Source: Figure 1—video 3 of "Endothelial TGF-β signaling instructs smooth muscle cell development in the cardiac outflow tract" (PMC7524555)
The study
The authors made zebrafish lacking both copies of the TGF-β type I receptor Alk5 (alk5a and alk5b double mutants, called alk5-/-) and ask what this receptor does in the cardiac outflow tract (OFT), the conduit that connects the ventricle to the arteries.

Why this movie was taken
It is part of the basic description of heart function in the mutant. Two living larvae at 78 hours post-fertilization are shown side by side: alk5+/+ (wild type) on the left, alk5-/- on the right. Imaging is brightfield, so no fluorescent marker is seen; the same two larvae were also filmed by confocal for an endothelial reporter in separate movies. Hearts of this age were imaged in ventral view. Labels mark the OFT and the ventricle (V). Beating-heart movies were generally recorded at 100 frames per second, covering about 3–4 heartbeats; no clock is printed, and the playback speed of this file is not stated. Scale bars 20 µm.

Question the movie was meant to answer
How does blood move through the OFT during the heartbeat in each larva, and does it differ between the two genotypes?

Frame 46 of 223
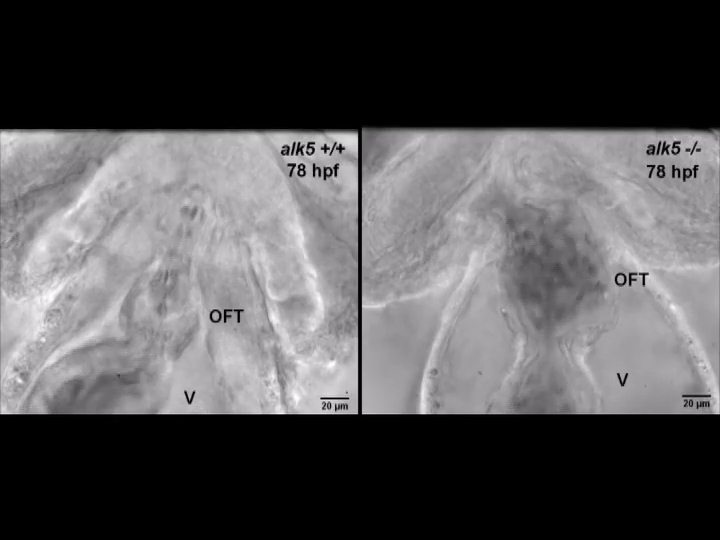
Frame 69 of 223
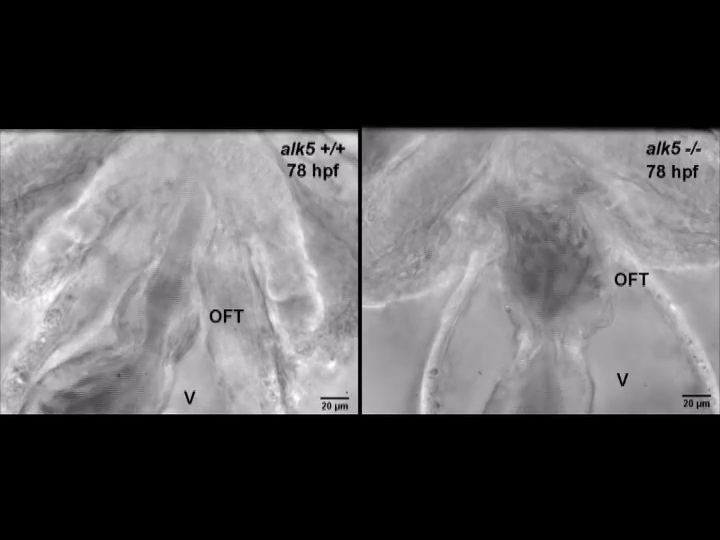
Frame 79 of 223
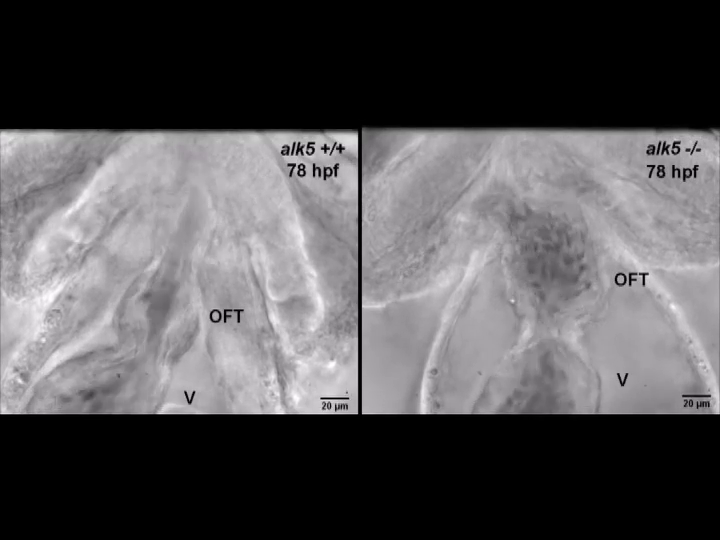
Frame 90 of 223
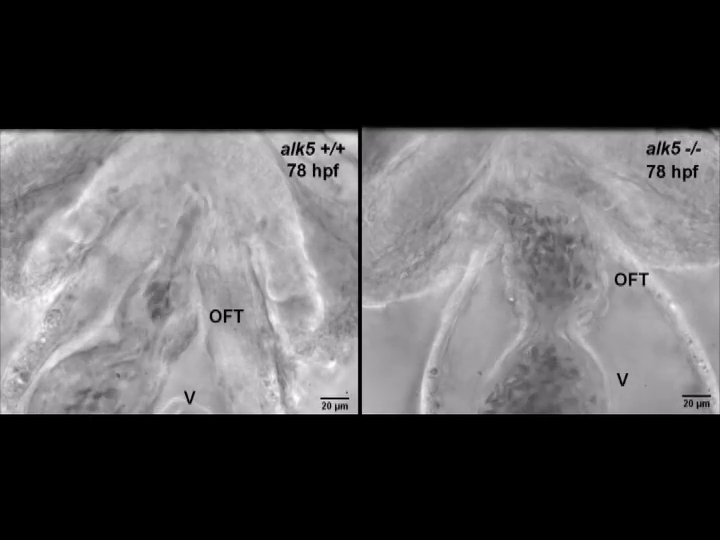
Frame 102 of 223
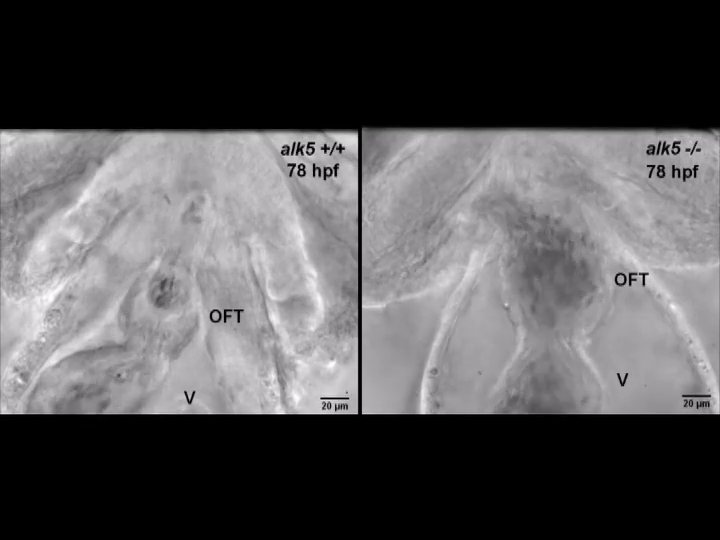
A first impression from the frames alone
Mutant OFT blood reverses at the junction every beat, while wild-type OFT blood keeps draining forward. Seen: near frames 58-61 the neck holds a continuous column of nearly still cells. Cells below the neck then turn into a cone moving into the ventricle, and the OFT pool converges on the neck and shrinks from about 73 to about 50 µm. This repeats near frames 121-151 and 187-213. In the wild type the residual cells creep toward the ventral aorta, apart from a slip of a few µm just before ejection. Inference: the junction does not seal at the start of relaxation. The background does not state this. It is the clearest functional difference, although only one larva per genotype is shown.

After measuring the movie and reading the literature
Mutant outflow blood leaks back; paper says so
In one mutant zebrafish larva, in each of three recorded heartbeats, blood in the swollen outflow tract ran backward toward the ventricle as the sac shrank, while in the one normal larva it crept forward between ejections; the source paper already states this and cites this movie.

What is missing comes first. No red cell was followed across the neck, there is one larva per genotype, flow through the neck late in relaxation could not be resolved, and why the junction leaks was not tested.

The wild-type outflow tract receives blood at each beat, recoils, and passes it to the ventral aorta. In the alk5 mutant the first reader saw the swollen sac give blood back. In three of three beats the red-cell pool shrinks to about half its area. With duplicate frames removed, cells in the upper and middle pool travel 20-28 µm toward the ventricle while the neck walls rise about 15 µm to meet them. The same windows reverse sign in all three ejections. A grey column then runs from the pool tip through the neck and widens into a cone in the ventricle.

I then tested the neck itself, registered on its walls with slow texture removed. Early in relaxation the texture moves toward the ventricle in three of three beats, and in ejection it moves the other way in three of three. The correlation gain is modest. Some results go against a steady leak: the band just under the neck shows no clear early motion, late neck motion is close to zero, and late in relaxation cells below the neck move up toward it. So backward flow early in relaxation is well supported; its share of the whole deflation is unknown.

In the wild type, ventral-aorta cells advance 24-32 µm in three of three intervals between ejections, with a backward slip near the junction of 5-6 µm on average; one cluster slips about 25 µm. The blurred wild-type ejection phase was not tracked.

The reader's mechanism, a junction that fails to seal at the start of relaxation, is partly supported. In the confocal movie of the mutant the neck has narrowed from 13 to about 3 µm after about 15% of the sac's width loss and looks closed soon after. The wild-type neck also closes early, though its width trace is noisy. A genotype difference in closure timing is therefore not shown.

The main finding is not new. The source paper says the expansion is accompanied by an inability to pump blood onward, 'leading to retrograde flow into the ventricle', and cites this movie. Figures 1, 5 and 6 and Figure 3 supplement 1 plot expansion only. The nearest other paper opened reports aortic regurgitation with OFT aneurysm in ltbp1/ltbp3 mutants. This is a correct reading of a reported phenotype, so it scores low.

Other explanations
1. Only forward drainage into the arch arteries. For: two lateral vessels leave the mutant OFT; confocal walls look apposed for about 85% of the width loss. Against: pool cells move 20-28 µm away from the arches in 3 of 3 beats and early neck motion is backward in 3 of 3. As sole cause about 0.04; a forward or out-of-plane share of the late deflation is not excluded.
2. Tissue or focus motion mistaken for flow. Against: neck walls move the opposite way at correlation about 0.99, and the neck result survives registration on those walls. About 0.01.
3. Ventricular cone filled only from the atrium. Fits the late darkening and the late upward cells; not the early neck motion or the column. As sole cause about 0.03.
4. Duplicates, combing and codec blur. Present; duplicates removed; they lower the neck correlations but do not explain a sign that alternates with the beat.

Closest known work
PMC7524555 (source; opened by passages): same movie, same conclusion. Left over here: measured displacements, the early neck reversal, and the observation that the confocal neck narrows early.
PMC8990920 (opened by passages): ltbp1/ltbp3 double mutants develop OFT aneurysm and aortic regurgitation between 3 and 5 dpf (its Movies 1 and 2), and the paper compares them with alk5 mutants. Same kind of defect in a related pathway; different genes, later onset.
PMC2773122 (abstract opening only): normal reversing flow between atrium and ventricle before valves form; different site.
PMC13125888 (abstract opening only): fibrillin-3-deficient zebrafish with bulbus dilation and valve abnormalities; regurgitation not checked.

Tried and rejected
A check failed (missing module). Raw neck-lumen tracking followed wall texture; it was replaced by the registered, texture-subtracted test, which resolves ejection and, weakly, early relaxation but not late relaxation. Neck mean intensity was rejected (refractile walls cross the window). Ventricular darkening alone was rejected (atrial filling). The lowest pool patch p5 gave only +4 to +8 µm in relaxation, and neck tissue enters it; not used as evidence, though smaller than the others. The blurred wild-type ejection phase was not tracked, so a brief wild-type backflow in that phase is untested.

